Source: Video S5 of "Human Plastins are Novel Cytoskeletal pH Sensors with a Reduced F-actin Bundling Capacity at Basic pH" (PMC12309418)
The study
Plastins are proteins that cross-link actin filaments into bundles. The authors test whether pH within the physiological range affects how human plastins 2 and 3 (PLS2, PLS3) work with actin, using purified proteins and cultured cells.

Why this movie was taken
It is the pH 8.0 half of a pair; a companion movie shows pH 7.0. There are no cells. Purified rabbit skeletal muscle actin (1.5 µM) polymerises with 50 nM PLS3 and 0.5 µM TRITC-phalloidin, a dye that binds filaments (magenta), and is imaged by TIRF microscopy, which shows only what lies near the glass. PLS3 itself is not labelled. Brighter lines are taken as bundles, dimmer ones as single filaments; newly grown ends can look dim because phalloidin binds slowly. Four panels side by side are separate examples at the same pH. Coloured arrows mark ends of chosen bundles, one colour per bundle; arrowheads mark some events the authors point out. Recording began about 2 min after mixing; the clock runs 0 to 360 s. Scale bar 4 µm. The pH is not printed on the opening or closing frame; it comes from the caption.

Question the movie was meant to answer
How do actin filaments and bundles behave over time with PLS3 at pH 8.0?

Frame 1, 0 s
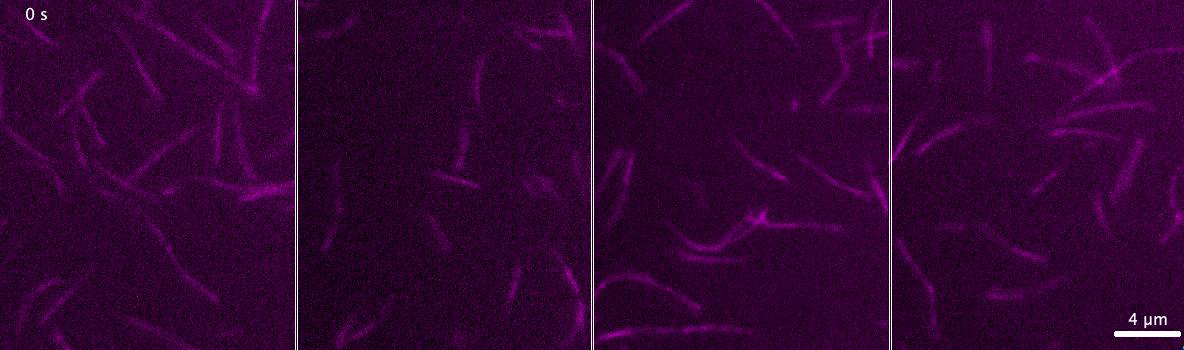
Purified actin is assembling here with a cross-linker and no cell around it. ATP-actin monomers nucleate filaments that then elongate, mainly at their barbed ends. PLS3 has two actin-binding domains in one polypeptide, so a single molecule can hold two filaments side by side; in other work plastins make tight bundles this way. At 50 nM there is about one PLS3 per 30 actins, so bundling should depend on how readily each molecule engages a second filament, a step that pH might tune. The movie asks whether, at pH 8.0, filaments that meet become bundles, and whether those bundles grow, stay together or come apart.

About two minutes after mixing, polymerisation is well under way but bundling looks sparse. Most filaments are separate, a few micrometres long, dim and randomly oriented, and many cross or touch without aligning. Some have a fainter stretch at one end, as in the close-up, probably newly grown actin that phalloidin has not yet saturated, though an end lifting away from the glass would also look faint. Brighter stretches, such as the branched cluster in the third panel, may be early bundles or just overlaps; PLS3 is unlabelled, so only later behaviour can tell.

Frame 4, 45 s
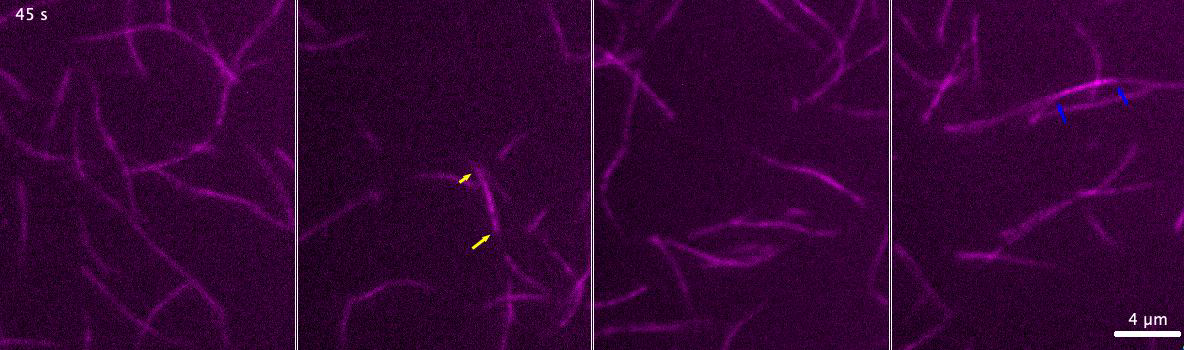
Growing filaments are starting to pair side by side, and the first bundles appear. In the second panel, two filaments meet in a narrow V at 15 s. By 30 s they lie together as one brighter line about 4 µm long, and at 45 s that line has tilted without separating. An unmarked V in the third panel closes the same way. Thermal motion probably brings filaments together at a shallow angle, and PLS3 then bridges them, each link making the next easier, like a zipper. In the fourth panel, long filaments share only a brighter middle stretch, with dimmer single filaments continuing beyond it, as expected if pairing is partial.

Bundling remains selective: in the first panel filaments have lengthened into a loose mesh, and most steep crossings stay crossings. The third panel's branched cluster largely came apart by 15 s, so it was more likely overlap or weak contact than a stable bundle. Fifteen seconds of persistence cannot yet show how durable the new pairs are.

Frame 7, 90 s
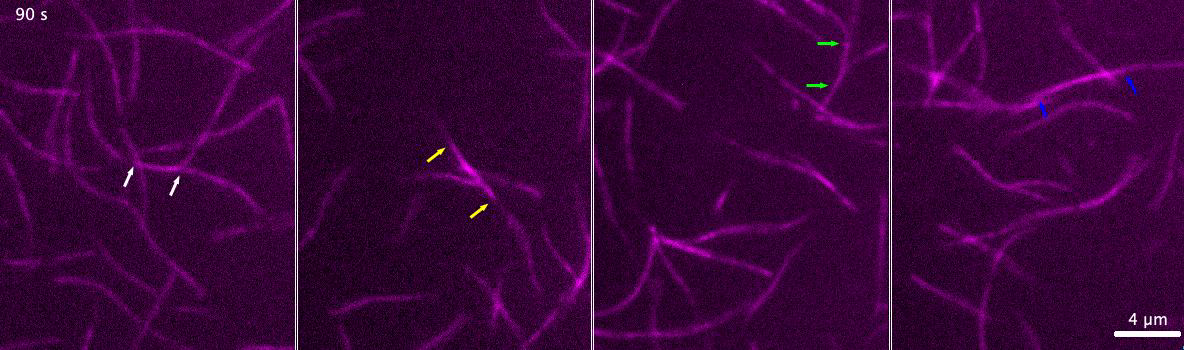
PLS3 is holding filaments together, but the links look reversible: bundles zip and unzip along their length. In the second panel, the marked pair stays aligned over about 4 µm at 60 s, then its strands bow apart in the middle at 75 s (arrowheads) while still joined toward both ends. By 90 s it is again a compact line. Probably a few bridges release, thermal bending opens the gap, and the remaining bridges keep the strands close enough to relink. However, a third filament crosses the pair at the same place, so it may form one side of the gap or help to open it.

Other bundles also shift their limits. The fourth panel's shrinks to about 2 µm at 60 s, then extends to about 5.5 µm by 75 s. A newly marked bundle in the first panel shortens, while one in the third slowly lengthens. Elsewhere in the third panel, several filaments gather into the unmarked stem of a fork, which keeps brightening to 90 s, so bundles are still forming as well. The zipper I described therefore runs both ways.

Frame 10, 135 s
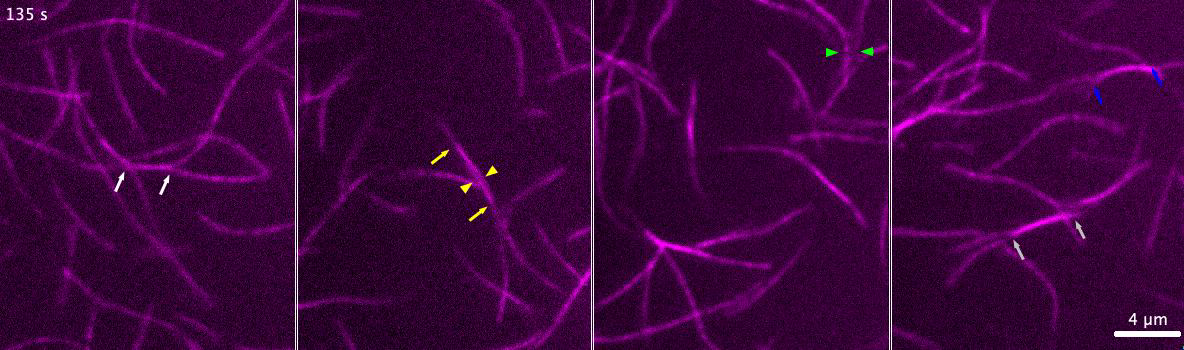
PLS3 bundles are now taking different courses: one comes apart over most of its length, while others build or hold. In the fourth panel, the bundle that spanned about 5.5 µm at 90 s has splayed into separate filaments by 105 s (arrowheads). By 120 s filaments there are aligned again, but over only about 3.5 µm, and this shorter stretch is still there at 135 s. Probably too few bridges were engaged at once to resist thermal bending, while filaments left close together could soon relink. A second bundle below it, about 7 µm long at 105 s, retreats to about 4 µm by 135 s as its filaments diverge beyond the bright segment, consistent with unzipping from the ends.

At that panel's border, filaments that were scattered at 90 s lie together as one bright line from 105 s through 135 s, and the stem of the third panel's fork brightens further. The first panel's short bundle holds at roughly 3 µm. The second panel's pair stays compact until 120 s, then looks fainter and possibly loosened at the arrowheads, where another filament touches it. The third panel's marked bundle also weakens at its arrowheads, though separate strands are hard to resolve there.

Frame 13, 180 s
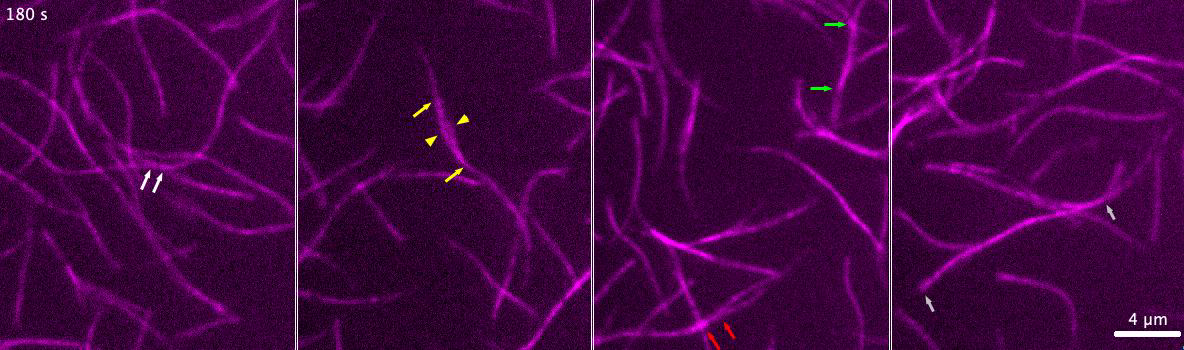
PLS3 bundles are both zipping and unzipping over these 45 s, sometimes over many micrometres within 15 s. In the fourth panel, the lower bundle lengthens from about 4 µm to 6 µm by 165 s, then to roughly 12 µm at 180 s as strands that had splayed beyond its end come together. That last jump is far too fast for polymerisation at 1.5 µM actin, so existing filaments must be aligning, probably with PLS3 bridging them as they close. The bundle above it separates again by 165 s.

Elsewhere stability differs sharply. The first panel's short bundle opens at 150 s, re-forms, then shrinks to under 1 µm. A newly marked bundle in the third panel falls from about 3 µm to 1 µm, while the pair above it shows a clear gap at 165 s and closes by 180 s, supporting the loosening I suspected there earlier. A short, upright, unmarked pair beside the fork also opens at 150 s and is closed at 165 s. The second panel's pair loosens in its middle again, still joined at both ends. By contrast, the stem of the third panel's fork and the bright line at the fourth panel's border stay compact throughout, perhaps because more filaments or bridges share the load.

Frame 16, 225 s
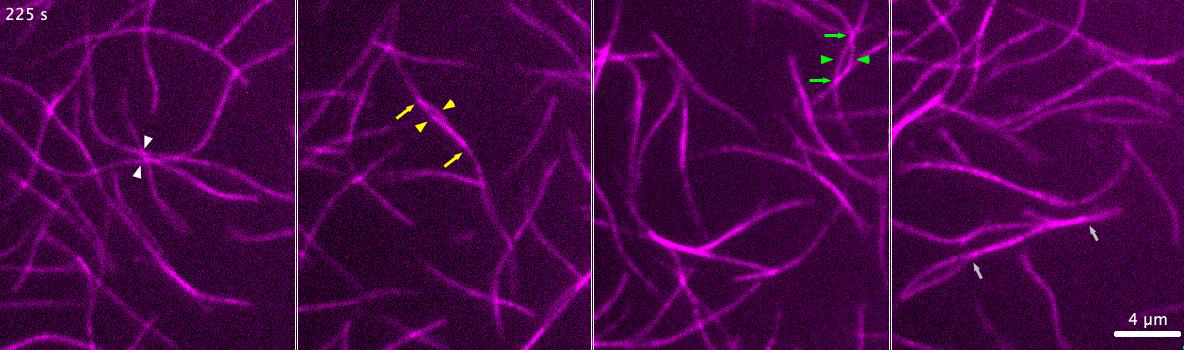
PLS3 bridges in the marked bundles are now mostly losing ground, although several other contacts hold. In the fourth panel, the roughly 12 µm bundle shortens to about 10 µm at 195 s. By 210 s its far end has opened into two strands, leaving only about 7 µm aligned, and that stretch stays similar at 225 s. The strands come close again near their tips, so probably bridges failed along a segment before the outermost contact did. A filament that had merged at the other end also bends away by 225 s.

Short bundles fare worse, probably because few bridges hold them. The first panel's sub-micrometre remnant is just a crossing from 195 s onward. In the third panel, the lower marked bundle regrows to about 2 µm, then is gone by 210 s, while the upper pair opens, closes and reopens at successive 15 s steps. The second panel's pair keeps its roughly 4 µm span despite middle loosening. Two unmarked bundles in the third panel, the fork's stem and the short upright pair beside it, are still bright at 225 s, and filaments low in the first panel draw together into a brighter stretch. Stability therefore varies between bundles even at one pH.

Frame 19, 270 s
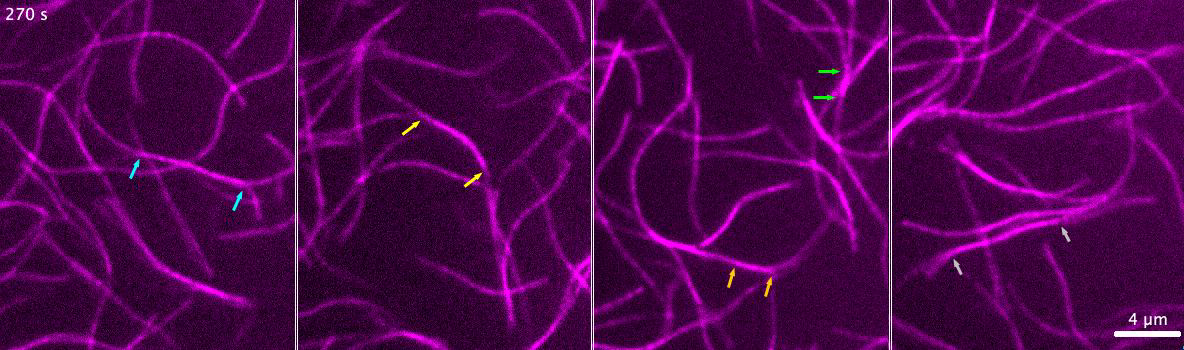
PLS3 is now rebuilding bundles as readily as it loses them, so the losing trend of the last interval was not one-way. In the first panel, two filaments that diverged beyond a crossing zip together over about 3 µm by 240 s, 4 µm by 255 s and 6.5 µm by 270 s. That again outpaces polymerisation; each bridge probably holds the next stretch close enough to link. The unmarked bundle lower in that panel splits into two tips by 255 s and is one bright line again at 270 s.

The second panel's pair loosens progressively nearer its lower end, then is compact and bright at 270 s, spanning nearly 5 µm. Bridges may be releasing ahead of the gap while re-forming behind it, although successive separate gaps would look similar.

Long bundles remain unstable: the fourth panel's grows from about 7 to 12 µm by 255 s, then returns to about 7 µm at 270 s. The third panel's upper pair shrinks to 1-2 µm, and the short upright bundle splays at 240 s and is lost by 270 s. The fork's stem nevertheless stays bright, and along one of its prongs two strands seen apart at 255 s close into a newly marked contact of about 2 µm.

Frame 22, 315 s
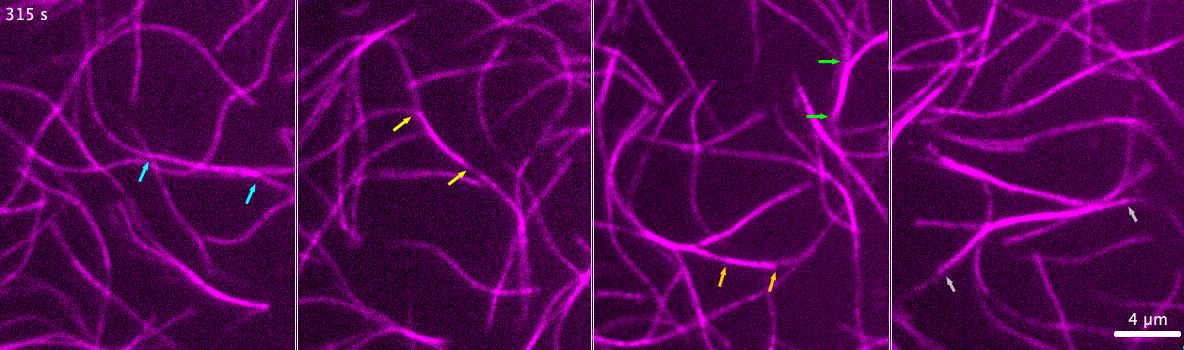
PLS3 is zipping and re-zipping filaments more than it loses them over this interval, and some long contacts now last longer. In the fourth panel, the bundle lengthens from about 7 to nearly 11 µm by 285 s and stays at 11-12 µm through 315 s, which softens my "long bundles remain unstable". A strand still diverges near one end at 315 s, so probably only part of that length is densely bridged. The first panel's bundle keeps about 6.5 µm.

Bridges still release locally. The second panel's pair opens into two clear strands at 285 s, with no other filament crossing the gap, narrows at 300 s and is compact again at 315 s, probably because intact links at both ends hold the strands within relinking distance. In the close-up, a long, dim filament is still alone at 285 s; by 300 s a short filament touches it, and at 315 s the two lie side by side over a few micrometres, probably a contact in the making.

Partners can also change. The third panel's upper bundle regrows from under 2 to 3-4 µm, and it now runs on as one bright line along a filament that earlier only crossed it, so probably that filament has joined or replaced one of the pair. The lower contact fluctuates around 2-3 µm.

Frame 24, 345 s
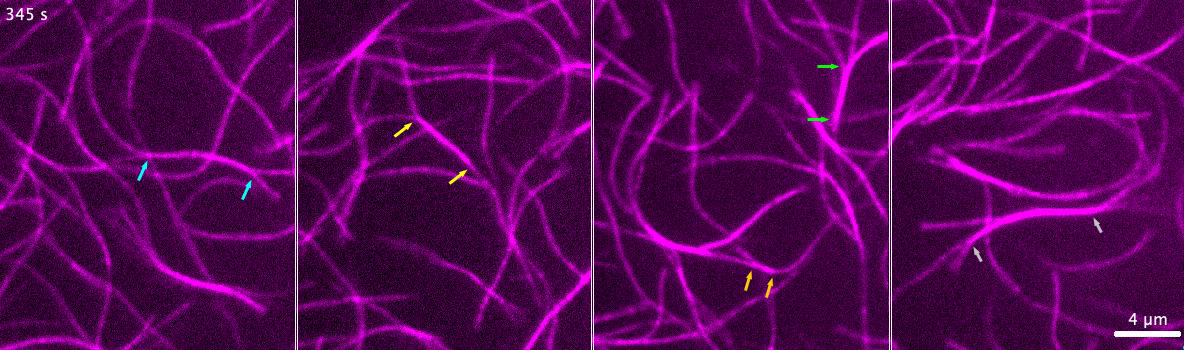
PLS3 bridges are again giving way mainly at bundle ends, while compact cores hold. In the fourth panel, the bundle retreats from 11-12 µm to nearly 10 µm at 330 s and about 7.5 µm at 345 s, as filaments beyond its end separate. The longer-lasting contact I noted was therefore temporary, although the remaining core is bright and smooth, so it probably contains more filaments, more bridges, or both. A side strand splays further at 330 s and is gone by 345 s; it may have zipped in or left the illuminated layer.

The second panel's pair opens in its middle at 330 s and closes again by 345 s, over about 4.4 µm. The first panel's bundle loosens near one end at 330 s, then re-forms over roughly 6.5 µm. In the third panel, the lower contact halves to about 1.5 µm, then reappears nearer the filament tips with a gap behind it, so its bridges are probably exchanging between sites. The upper bundle stays near 3.5 µm, showing that some contacts persist alongside this turnover.

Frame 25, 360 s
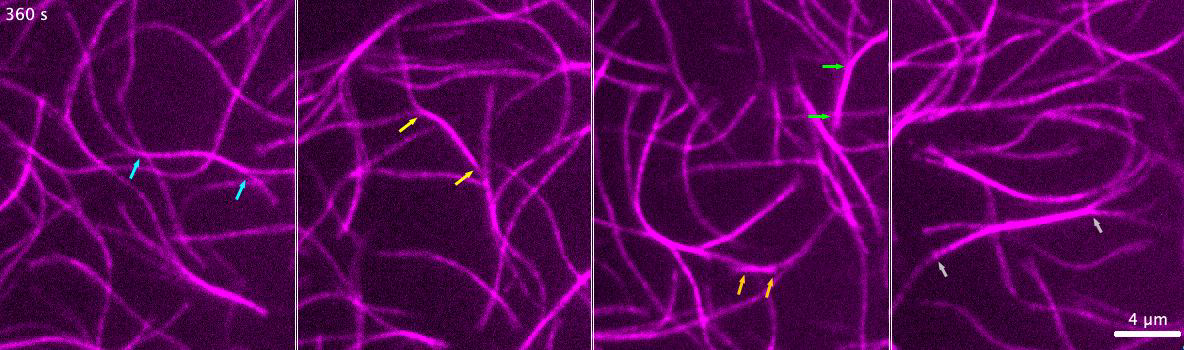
PLS3 bridges are winning back lost length as the movie ends. In the fourth panel, the strands that had separated beyond the bundle's bright core come together again, so it extends from about 7.5 µm to nearly 10 µm in 15 s, more readily explained by re-zipping than by growth. The second panel's pair stays compact at about 4.7 µm and curves as one unit, so enough bridges are engaged to make its filaments bend together. Just below it, unmarked filaments now share a brighter stretch, probably a newly zipped contact. The first panel's bundle and the third panel's upper pair barely change, while the lower contact there remains under 2 µm.

Over six minutes at pH 8.0, PLS3 makes bundles that persist for minutes in places but repeatedly open, shorten and re-form, amid many single filaments. This fits weak, reversible bridging; with PLS3 unlabelled, bridge turnover is inferred, and only the pH 7.0 movie can show whether pH causes it.

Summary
Purified actin elongates into filaments, and PLS3, with two actin-binding domains in one molecule, can bridge filaments that come alongside. At 0 s short, mostly separate filaments were already growing; visible filament length roughly doubled over the next two minutes. By 30-45 s some had paired, and the second panel's pair closed from a V. From 75 s bundles opened in the middle, shortened from their ends or came apart: the fourth panel's first bundle splayed by 105 s, partly re-formed, and separated again by 165 s. Its second bundle went from 4 to 12 µm between 135 and 180 s, fell to 7 µm by 210 s, and kept fluctuating, nearing 10 µm at 360 s. The second panel's pair repeatedly opened and reclosed yet lasted to the end. A few unmarked bundles, formed by about 105 s, stayed bright throughout. Probably each PLS3 bridge is short-lived, thermal bending separates weakly linked stretches, and the remaining links let them re-zip. In structural work PLS3 (T-plastin) holds a first filament by one domain (ABD2) before the other (ABD1) engages a second and might let go and re-engage [PMC9478642], so that second contact is a plausible weak point.

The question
At pH 8.0 with PLS3, filaments form bundles that are dynamic: they zip, open internally, retreat from their ends, change partners and re-form, often within 15 s. Some contacts disappear, while others last for minutes. The best evidence is the second panel at 285-315 s (opening, then closing), the fourth at 90-120 s (splaying, partial realignment) and 165-210 s (extension, then retreat), and the first at 225-270 s (zipping). In the pH 7.0 companion, marked bundles mostly keep their place and length once formed, and none is flagged as opening; their marked ends typically shift by about 0.3 µm between frames, against about 0.7 µm here and over 2 µm for the longest bundle. This suggests less stable bridging at pH 8.0. It is not proof: the bundles in both movies are chosen examples, several pH 7.0 bundles already existed at 0 s, PLS3 is invisible, and all filaments brighten about threefold here, so brightness alone does not identify a bundle.

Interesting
1. Stability differs between bundles in the same mix. The stem of the third panel's fork and a bundle at the fourth panel's border stay bright from about 105 s to 360 s, while others vanish; one low in the first panel splits at 255 s and recloses. Filament polarity, filament number or PLS3 density might explain it. The difference is fairly certain, its cause unknown. Test with polarity-marked filaments and labelled PLS3.

2. The second panel's pair reopens in its middle while its ends stay joined. Bridges may cluster, or filament bending may strain the middle. The gap at 285 s is clear; at 75 s a crossing filament complicates it. The explanation is speculative. Test with single-molecule imaging of PLS3 alongside bending measurements.

3. Bundles lengthen by several micrometres in 15 s, when growth at 1.5 µM actin should add under 1 µm per barbed end. Zipping of existing filaments is therefore very likely. Longer filaments and crowding may favour the longer late bundles, though this is a guess. Test with capped, preformed filaments of set length and density, imaged faster than every 15 s.

